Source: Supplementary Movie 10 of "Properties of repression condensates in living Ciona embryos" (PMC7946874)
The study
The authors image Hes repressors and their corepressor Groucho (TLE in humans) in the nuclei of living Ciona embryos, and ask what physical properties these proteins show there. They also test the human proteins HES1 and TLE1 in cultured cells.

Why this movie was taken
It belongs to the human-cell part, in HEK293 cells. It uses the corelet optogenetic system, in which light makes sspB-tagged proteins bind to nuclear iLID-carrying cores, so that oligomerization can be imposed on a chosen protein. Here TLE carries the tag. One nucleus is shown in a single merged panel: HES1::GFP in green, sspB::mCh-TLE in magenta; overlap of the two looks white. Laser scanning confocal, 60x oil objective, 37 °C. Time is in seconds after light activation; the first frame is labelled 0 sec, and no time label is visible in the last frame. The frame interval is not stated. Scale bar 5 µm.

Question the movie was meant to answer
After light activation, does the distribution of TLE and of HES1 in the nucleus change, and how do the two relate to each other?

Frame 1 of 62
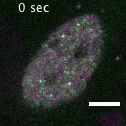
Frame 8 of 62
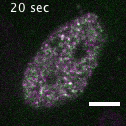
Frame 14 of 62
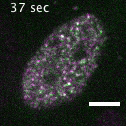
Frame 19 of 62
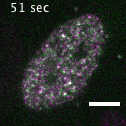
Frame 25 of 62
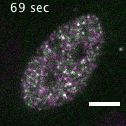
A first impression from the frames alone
The pattern at time zero predicts where TLE/HES1 assemblies end up. Seen: shared or HES1-rich puncta present at 0 s occupy the same places as strong shared foci at the end, and few strong foci move. The earlier notes also measured that the faint HES1 texture of the first two frames predicts the later HES1 pattern (correlation about 0.65 at 20 s, 0.37 at the end), whereas a shifted pattern does not. Inference: light may amplify pre-existing repressor sites rather than nucleate at random, so the optogenetic map would partly be a map of endogenous anchors. Unequal chromatin density shaping both patterns is the main alternative.

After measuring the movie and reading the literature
Some light-made repressor clusters form on existing spots
In one human nucleus, a minority of the corepressor clusters made by light sit where HES1 and TLE were already concentrated, while most of the final pattern is not foretold by the starting picture.

Does light place TLE/HES1 assemblies at random or on sites already there in the dark? The deciding tests (light cycling, chromatin label, TLE corelets with mutant HES1) cannot be run on these movies, so cause is inference throughout, from one nucleus per condition.

The observation is partly right. In frame 1 alone, away from nucleoli and rim, the HES1 pattern correlates with its own end pattern at 0.51, TLE's at 0.35, and starting HES1 with final TLE at 0.47; shifted patterns give 0.00±0.07. Drift, saturation, bleaching and compression do not explain it.

The title overstates it. The start explains about a third of the final HES1 pattern and a sixth of TLE's. Only 3 of the 20 brightest end foci lie on top-20 start foci, no better than chance (1.9); in HES1 alone it is 6 of 20 against 1.8. Of six bright start foci, two double and stay. Old texture keeps its strength (slope about 1), and the contrast added later is nearly unrelated to it (r 0.01-0.16). So 'amplifies pre-existing sites' holds for a few foci only.

In Movie 11, wild-type HES1 corelets keep their starting pattern (0.56), but without amplification (slope 0.79, growth r -0.19). In Movie 12 the DNA-binding mutant, bright spots removed, shows almost no forecast (0.06 for frames 1-3, null sd 0.05). Wild-type starts degraded to the mutant's reliability still give 0.22-0.35, so weak signal alone is not the reason. This fits DNA-held sites, in one mutant nucleus. Chromatin density remains a live rival, and green may include GFP-labelled cores.

I tested whether HES1's dark pattern leads TLE. Raw partial correlations suggested it (0.34 against 0.09), but with HES1's start degraded to TLE's reliability they become 0.25 and 0.22. I drop that claim.

The source paper shows before and after images in Supplementary Fig. 4 and proposes DNA as scaffold, without comparing positions. The general finding is in print: in Polycomb Corelets in HEK293 cells, de novo condensates appeared while pre-existing puncta grew (PMC8497513), and BRD4 Corelets returned to similar positions over light cycles when chromatin binding was intact (PMC11238092). What is left is a number for HES1/TLE: a minority of the final pattern is foretold. I rate it a new case of a known kind, of low interest.

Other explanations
1. Unequal chromatin density or excluded volume shapes start and end (about 30%). For: no chromatin label; coarser texture correlates more (HES1 0.68 at 2.5-8 px). Against: nucleoli and rim excluded; the mutant shows little starting texture, though it is another cell and focus. Not excluded.

2. Pure persistence without any seeding by light (about 15% as the whole story). For: slope near 1, growth unrelated to start; frame 1 predicts the HES1 end as well as frame 11 (0.48 against 0.51). Against: two foci double in place.

3. Frame 1 already partly light-activated (about 5-10%). For: contrast rises within seconds (frame 2 to 3), and GFP imaging uses blue light (general knowledge). Against: figure labels it pre-activation, TLE then nearly smooth.

4. Green includes GFP-labelled cores. BRD4 work from the same system uses iLID-GFP-ferritin; this paper says only 'nuclear localized iLIDs', with no ferritin or core label named. Not excluded; it would weaken reading green as HES1 only.

5. Codec carry-over or noise: rejected.

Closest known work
Nearest: PMC11238092 (opened), BRD4 Corelets. A few puncta before light, de novo condensates after; on/off/on cycling shows positions recur more with chromatin binding intact and little for chromatin-noninteracting BRD4 deltaN. Same tool, same logic, and it already ran the first reader's proposed test. Differs: activator BRD4, itself chromatin-binding and itself the tagged protein.

PMC8497513 (opened): Polycomb Corelets in HEK293; 'many de novo condensates appeared, and the pre-existing puncta grew'; RNF2 condensates form at H3K27me3 marks. Same cell line and qualitative result, other repressors.

PMC12255298 (opened): Nanog, Pou5f3, Sox19b clusters are DNA-seeded and need the DNA-binding domain; no optogenetics in the passages read.

PMC7946874 (source, opened): DNA as scaffold for Hes.a condensates. A TLE/HES1 condensate search returned only the source as relevant.

Left as new: only the number for HES1/TLE corelets, that a minority of the final pattern is foretold.

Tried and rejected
HES1 leads TLE: raw asymmetry vanishes when reliability is matched; averaging frames 1-3 gives 0.23 against 0.09. General amplification: rejected (slope about 1, growth r about 0). Bright foci alone driving the correlation: rejected. Low signal alone explaining the mutant: rejected by noise-matched wild-type starts. Codec carry-over: first background region gave lag-1 0.45 but included the right side where specks move; left-only gave 0.06. Automatic mask for Movie 12 covered the whole frame; those numbers were discarded and the mask redrawn. Drift, bleaching, saturation: negligible.

